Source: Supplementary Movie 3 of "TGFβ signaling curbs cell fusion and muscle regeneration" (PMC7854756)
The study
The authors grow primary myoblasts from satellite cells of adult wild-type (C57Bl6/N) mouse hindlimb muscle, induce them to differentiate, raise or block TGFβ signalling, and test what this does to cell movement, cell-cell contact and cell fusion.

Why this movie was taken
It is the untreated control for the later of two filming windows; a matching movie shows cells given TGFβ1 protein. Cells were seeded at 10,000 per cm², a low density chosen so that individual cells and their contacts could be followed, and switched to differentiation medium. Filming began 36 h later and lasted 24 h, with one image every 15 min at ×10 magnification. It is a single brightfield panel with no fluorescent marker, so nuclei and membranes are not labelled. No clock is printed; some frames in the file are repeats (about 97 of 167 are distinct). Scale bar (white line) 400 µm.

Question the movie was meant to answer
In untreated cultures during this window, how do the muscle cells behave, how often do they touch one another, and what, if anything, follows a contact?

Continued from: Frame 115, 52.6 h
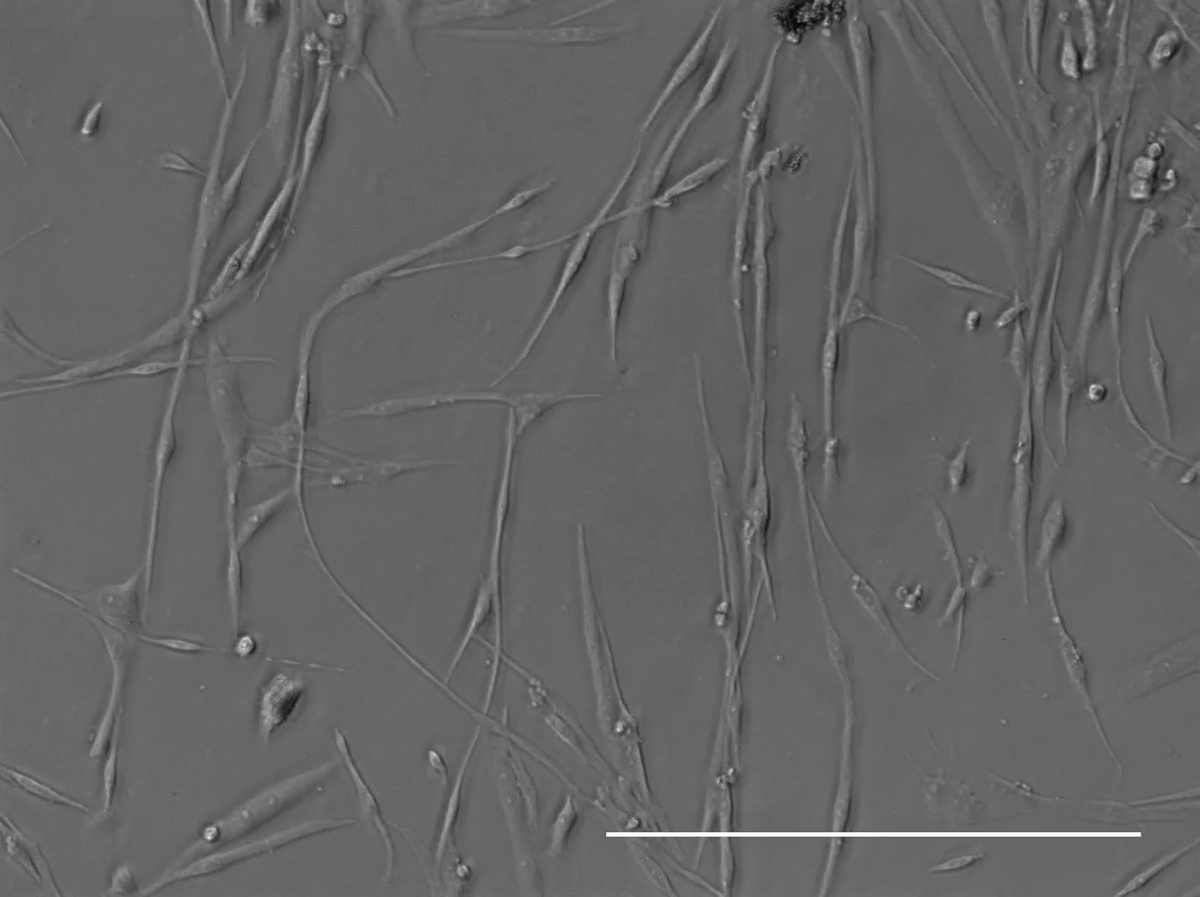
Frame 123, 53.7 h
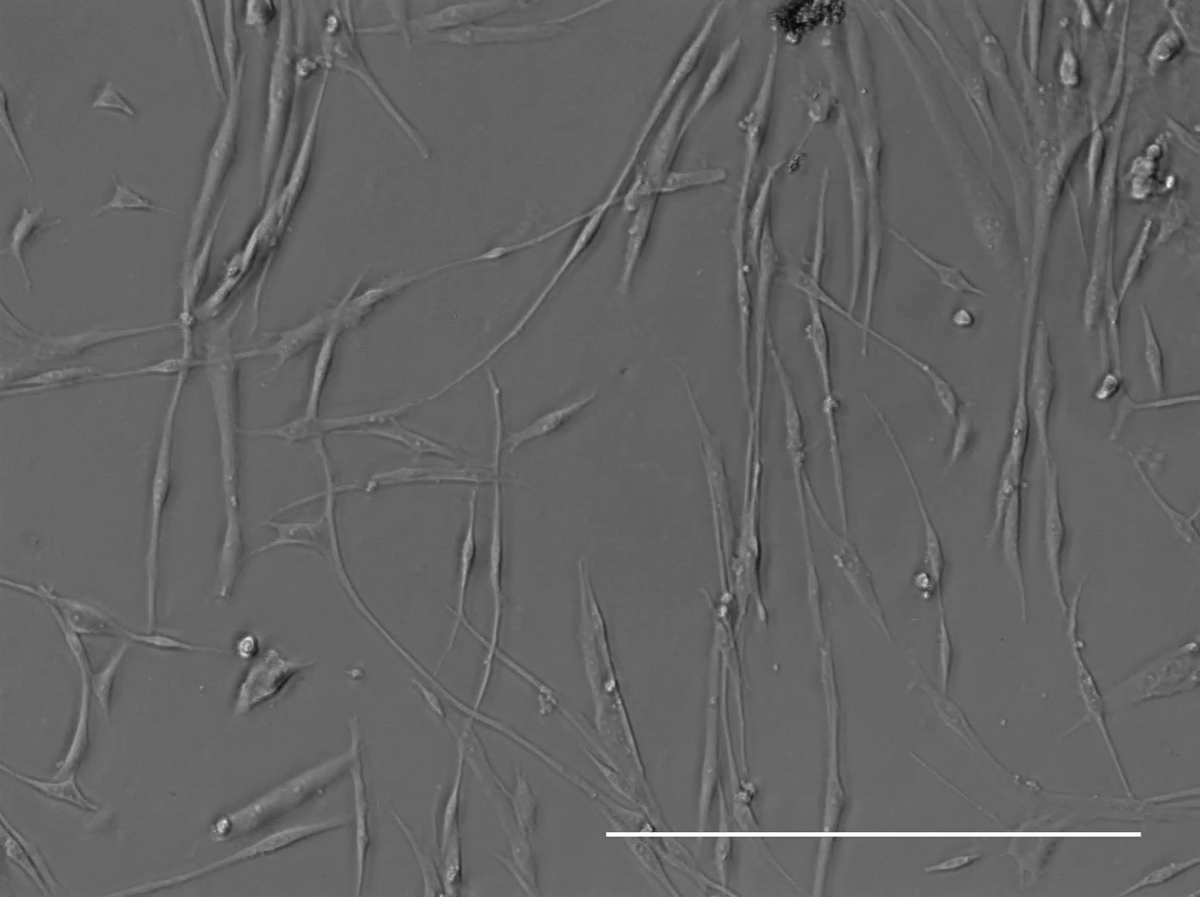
The myocytes dissolve the T-shaped junction and break the arch's smooth continuity, so both were adhesive assemblies. At the T, the horizontal cell slides toward the curved spindle while the triangular cell detaches and becomes a free spindle by 53.3 h, leaving the upright spindle's tip bare. The arch's upper cell spreads a ragged front toward the left-hand group from about 53.3 h. By 53.7 h it crosses the curved spindle at an angle, clearly a separate cell that has repolarised.

Released cells quickly re-engage. A long diagonal spindle extends its tip to the relocated horizontal cell by about 53.6 h, and the thin sheet beside the curved spindle resolves into elongated cells, one reaching the upright spindle. The small triangular cell on the flat cell's flank stretches to the curved spindle, then lets go of the flat cell by 53.7 h.

At lower left, a small cell emerges beside the joined pair, whose boundary remains unresolved; fusion is unproven. The granular cell rounds, then re-spreads undivided, again favouring temporary detachment.

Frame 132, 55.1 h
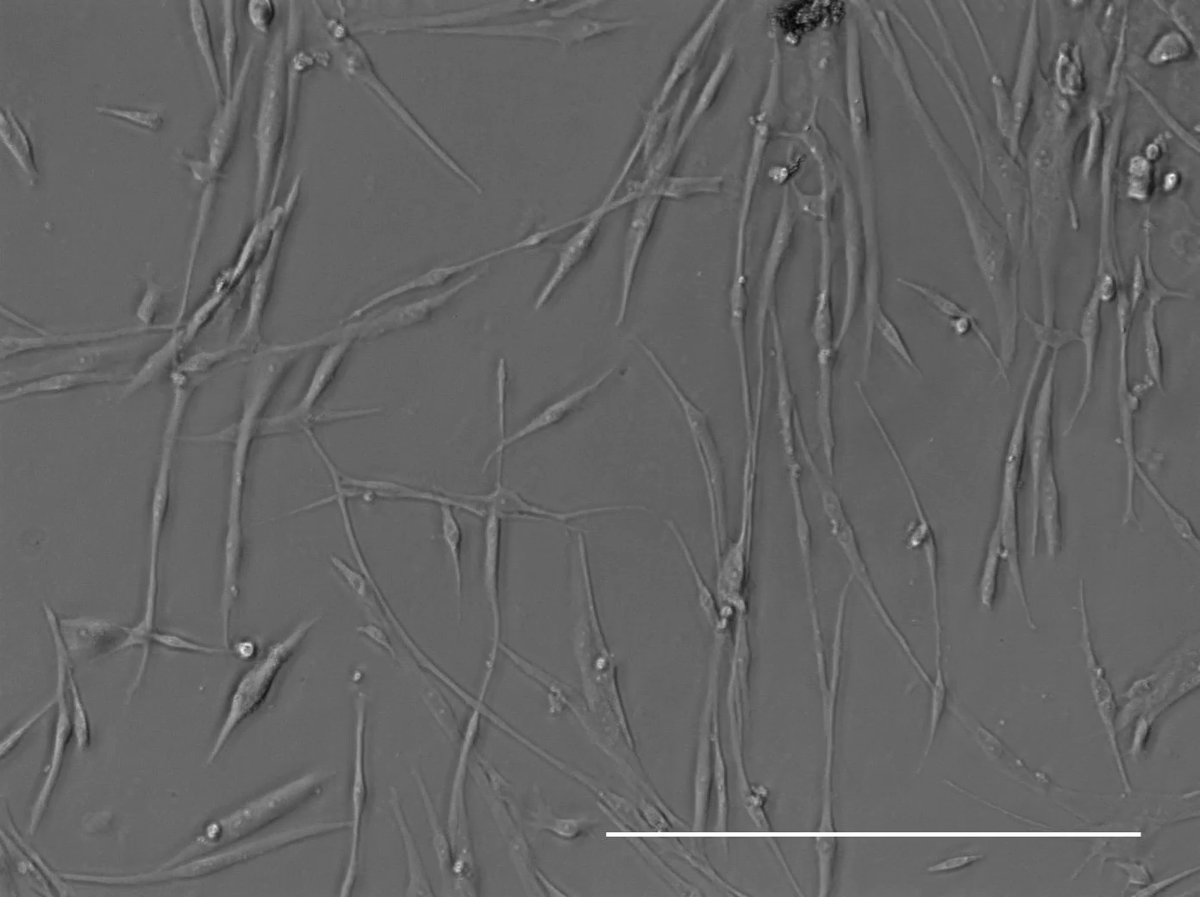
The myocytes again withdraw long processes and reconnect, and an open fusion candidate loses support. The arch's long spindle releases the horizontal cell by 54.3 h, touches the upright spindle's upper tip, then withdraws its process by well over 100 µm by 55.1 h, probably through actomyosin contraction after its anchorage failed. At lower left, the downward spindle separates from the flat cell by about 54.6 h and has its own upper tip by 55.1 h, so they were probably adhering or overlapping cells.

Other cells use their neighbours as tracks. The triangular cell on the curved spindle slides along its flank and elongates, staying distinct. A member of the horizontal group moves to the upright spindle and spreads there as a star-shaped junction. In the diagonal strand, one cell extends past its partner, leaving two visible side-by-side bodies.

The granular cell rounds, then becomes a bipolar spindle without dividing, so it remains viable. Contacts are plentiful, but I see no convincing fusion.

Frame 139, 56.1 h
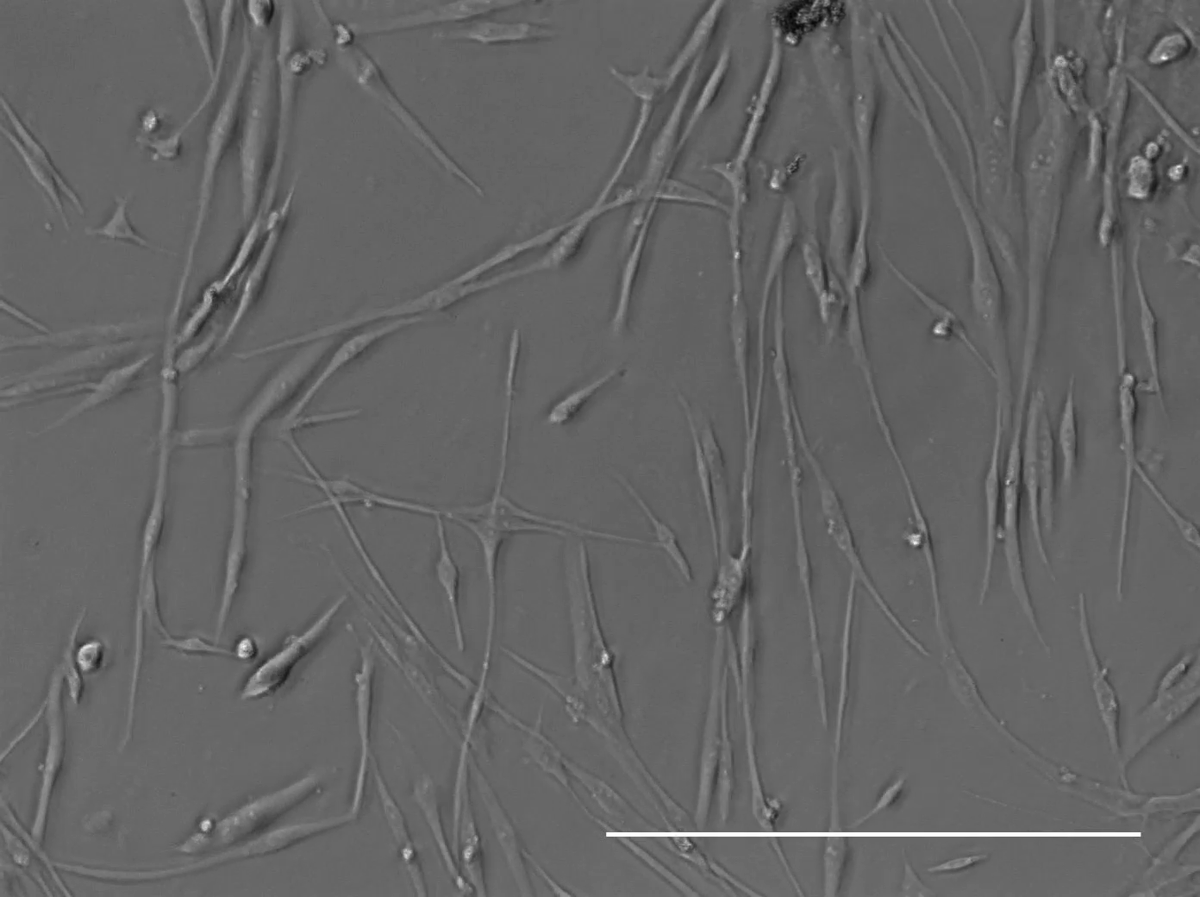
The myocytes now favour alignment, merging scattered spindles into long shared strands, though boundaries between many cells stay unresolved. On the left, a broad spindle bends from about 55.5 h until its upper body runs alongside the diagonal strand. A neighbour slides into that strand higher up, and the strand's far tip reaches the vertical group near the dark clump by 56.1 h. On the right, a spindle retracts its side-pointing tail and lines up with cells above and below, forming a curved strand roughly 500 µm long. Narrow necks between swellings favour adhesion, with neighbours probably guiding polarity.

Broad, pale cells in the right-hand strands show nuclei at more than one point, so some of these long cells are probably myotubes and not only chains. Their merger itself is not visible here.

Release continues. The flat cell at lower left detaches by 55.3 h and rounds beside two spindles, while the spindle it left extends its tip downward. At the star-shaped junction, one spindle lets go and shortens by 56.1 h, as the opposite arm contacts a small spindle.

The granular cell withdraws its lower tip without dividing.

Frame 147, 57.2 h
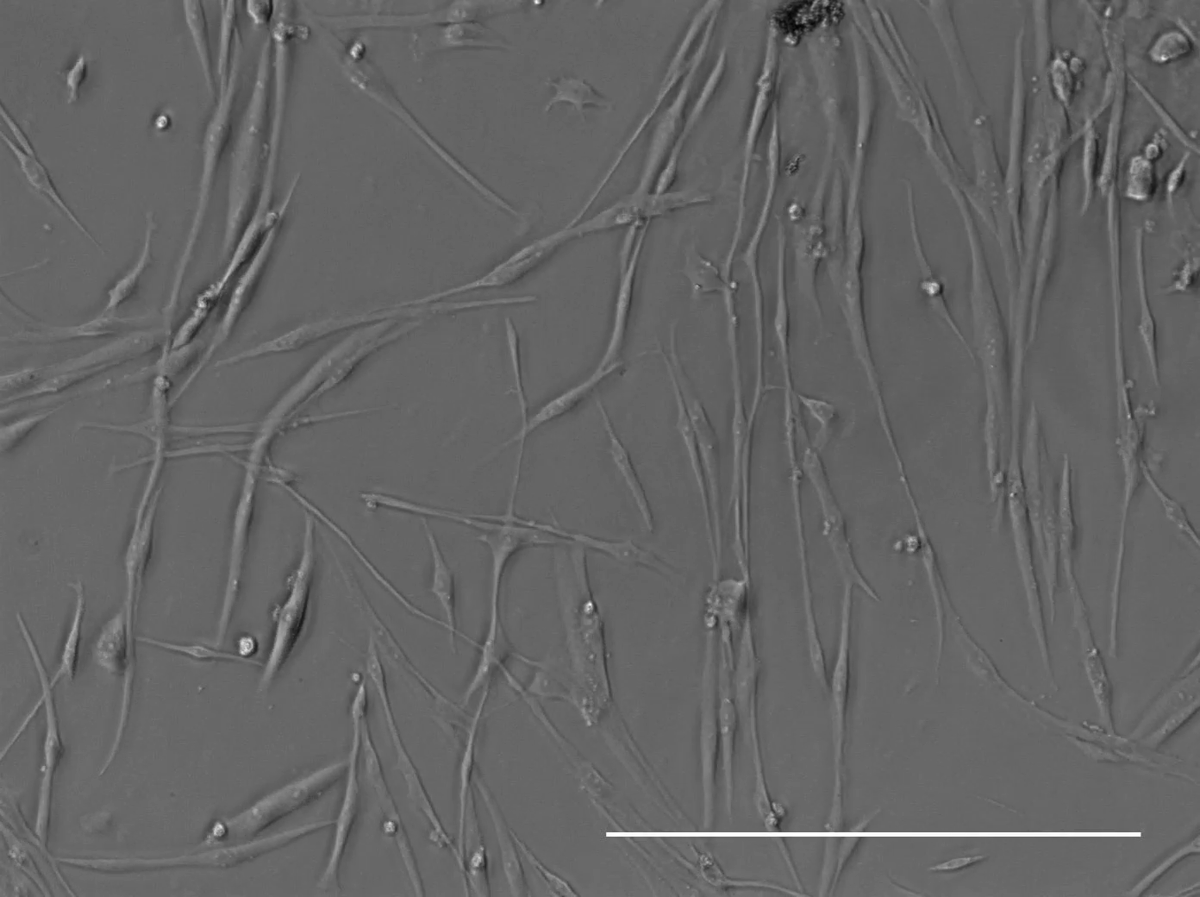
The myocytes partly undo the alignment noted at 56.1 h, so even shared strands remain reversible. The diagonal strand opens into overlapping spindles from 56.5 h. Its far tip stays anchored on the vertical group until 57.1 h, then is free and straighter by 57.2 h, consistent with release under tension.

A migrating cell builds a replacement link: the small free cell near mid-field probably shortens, then elongates by 56.8 h between the lower end of a descending spindle and the upright spindle. A narrow neck favours adhesion. At the star-shaped junction, the left arm lets go of the diagonal spindle it crossed by 57.2 h.

On the broad bent spindle, a small flanking cell becomes hard to separate by 57.2 h. Fusion is possible, but a bulge persists there, and flattening along the flank would look similar.

The flat cell at lower left alternately spreads and rounds before lying flattened against a spindle. The granular cell stretches into a bipolar spindle again. Neither visibly divides.

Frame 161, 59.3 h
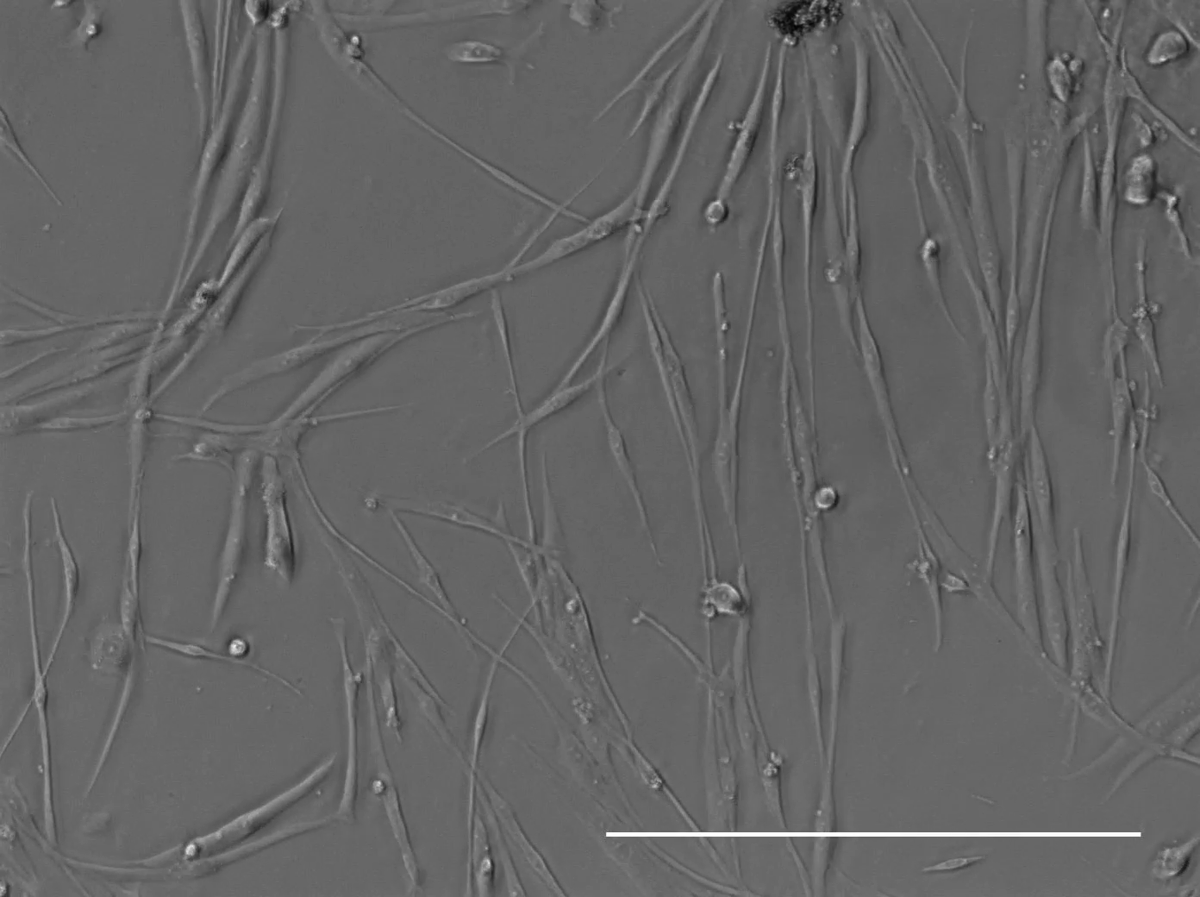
The myocytes rebuild another junction on the left and resolve one more smooth outline into separate cells. The granular cell extends its upper process to the bend of the broad spindle by 58.0 h, then shortens and hangs from it to 59.3 h. Cells from the left-hand group converge there too, forming a flattened node by 59.0 h. The bent spindle's lower body then separates as a blunt-topped cell, so the outline I treated as one spindle probably contained at least two adhering cells; pull at the node may have helped part them.

The star-shaped junction near mid-field also disperses by 59.3 h, leaving the upright spindle with a free, thin tip. Above it, a long spindle extends its tip onto the diagonal strand by about 58.3 h and holds it to 59.3 h.

To the right of the crossing strands near the bottom edge, a pale cell about 30 µm wide holds many nucleoli along its length, probably several nuclei, and is most simply a myotube; it keeps its width while thin spindles around it change partners.

A small triangular cell probably migrates about 150 µm to the right-hand strand. Two cells round up near the central strands by 59.3 h, their fate unclear. I see no new merger.

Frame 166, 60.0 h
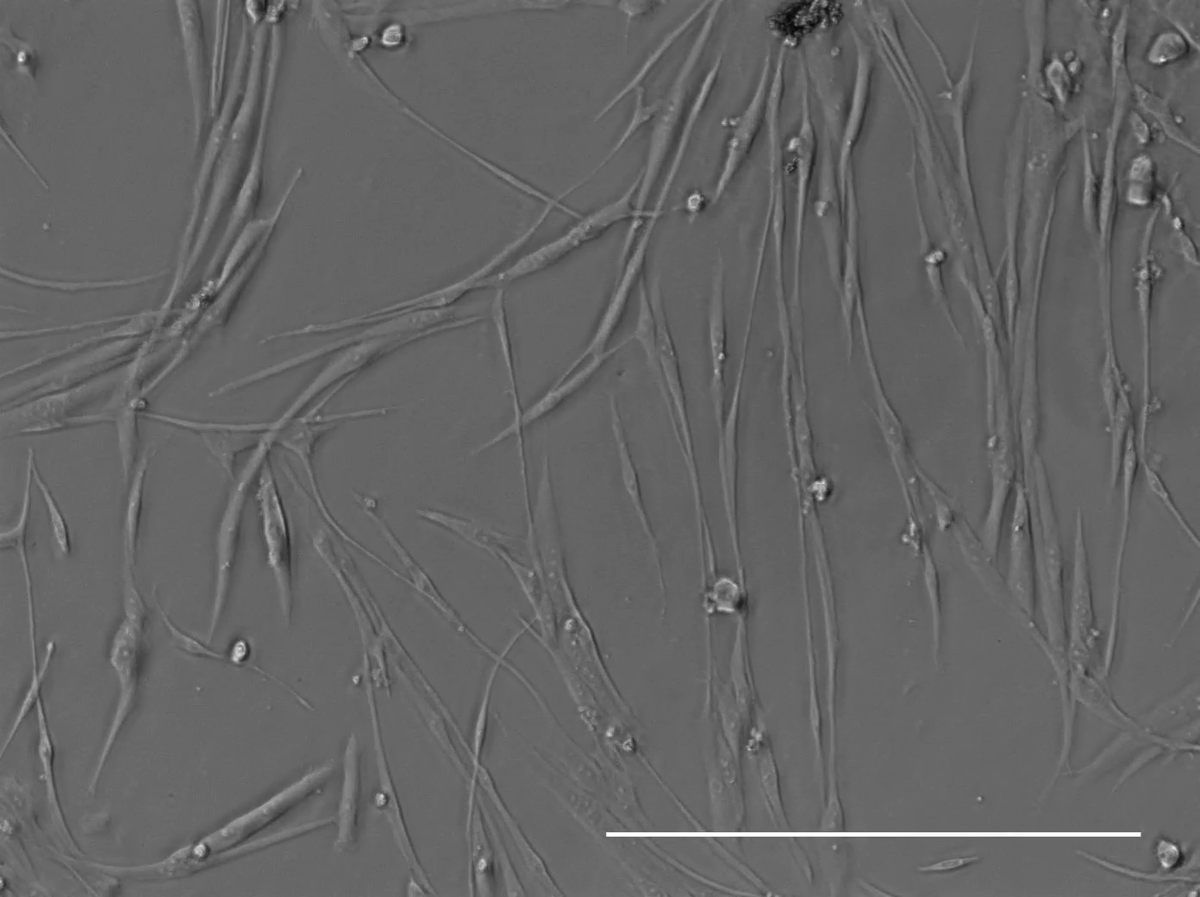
The myocytes end the movie re-forming one contact while others let go. On the left, the broad spindle's upper body and the blunt-topped cell that had parted from it rejoin by 59.6 h, and they follow one smooth bend to 60.0 h. Their recent separation favours renewed adhesion or overlap, but fusion cannot be excluded. The granular cell stays distinct beneath them and regains a tapered lower tip.

At lower left, the flat cell shifts into line with the vertical strand and forms a swelling, another unproven fusion candidate. The strand parts higher up by 60.0 h, and a slender side cell withdraws its tip. A long crossing spindle splits into two cells with separate tips.

Of the two rounded cells, one becomes irregular and the other briefly a doublet, then a smaller sphere; no daughters spread, so death is more likely than division.

The population has changed even though single contacts reverse. Free cells under about 110 µm number roughly 5, against 35 at 36 h, and the summed length of all outlines has risen from about 10 to 17 mm. Most former singles now lie in long strands. Broad cells with several nuclei are probably myotubes, so some contacts probably ended in fusion, though I could not follow one pair through an unambiguous merger.

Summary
In differentiation medium, myoblasts normally become elongated, motile myocytes. They meet, adhere through cadherins and, in some pairs, fuse through Myomaker and Myomixer; none of these molecules is labelled here. At 36 h most cells were separate spindles or triangles about 50–100 µm long, beside a few larger cells. One of these, by 39–43 h, showed at least three nuclei in a row, so it is most simply a myotube. From 36 to 43 h the single cells formed chains, bundles and tip contacts that broke within minutes to a few hours. Some were still cycling: one rounded cell apparently divided at 43.6–44 h. Local alignment rose early and levelled off by about 45 h, while elongation continued: the summed length of all outlines grew from about 10 mm at 36 h to 13.5 mm at 48 h and 17 mm at 60 h. Contractile traction probably kept pulling junctions apart while released cells attached elsewhere, so the arch and T-shaped junction of 52–53 h were gone or reshaped by 53.7 h. By 60 h only about 5 small cells were still free, against about 35 at the start; most of the field was long strands, including broad, pale cells with several nuclei. Individual junctions stayed reversible while the population became long, parallel and probably partly syncytial.

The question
The movie answers this partly. Untreated cells stayed motile and touched often, with new contacts in every interval, though I did not count them. Many contacts led to sliding, alignment or release: reversal is clear at 37.3, 45.0, 48.5, 49.5 and 53.7 h. Several apparent fusions later separated (47.3, 55.1 h). The best candidate is a side-by-side pair whose dividing seam closed from top to bottom between about 47.3 and 50.0 h, leaving one outline with a row of nuclei, but withdrawal of one cell's process could look the same. I followed no pair through an unambiguous merger. The loss of free cells, the growing length and the broad cells with several nuclei make fusion the likely end of some contacts; touching alone also reduces the number of free cells, so its share is unknown. In the matching TGFβ1 movie the same measures hardly moved (free small cells about 53 to 39, summed length 7.2 to 8.1 mm), consistent with a block after contact and with TGFβ braking fusion in chick embryo muscle (PMC7854724), but this is one field each, and the two fields already differed at 36 h.

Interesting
1. Alignment came before most of the elongation: it rose until about 45 h, then stayed level as cells lengthened to 60 h. Neighbours may set polarity first, increasing the contact area available for later fusion. The order is measured in one field, its cause uncertain. Measure orientation and nuclei per cell at several densities, with N-cadherin blocked or actomyosin inhibited.

2. A broad, smooth cell near the bottom edge stayed nearly in place from 43.3 to 60.0 h while thinner cells came and went on its flank. It shortened from over 200 µm to about 110–130 µm and thickened while others wandered. It may be a more differentiated myocyte or small myotube that has lost motility. I am moderately sure of its identity across frames, less of its state. Track it with nuclear and membrane labels, then stain for myosin heavy chain.

3. A granular cell repeatedly rounded and re-spread without visible division (about 50–59 h), perhaps through cycles of weak substrate adhesion and contractility rather than death. The behaviour is fairly clear, the mechanism a guess. Image focal adhesions with a viability dye, and vary matrix coating or ROCK activity.

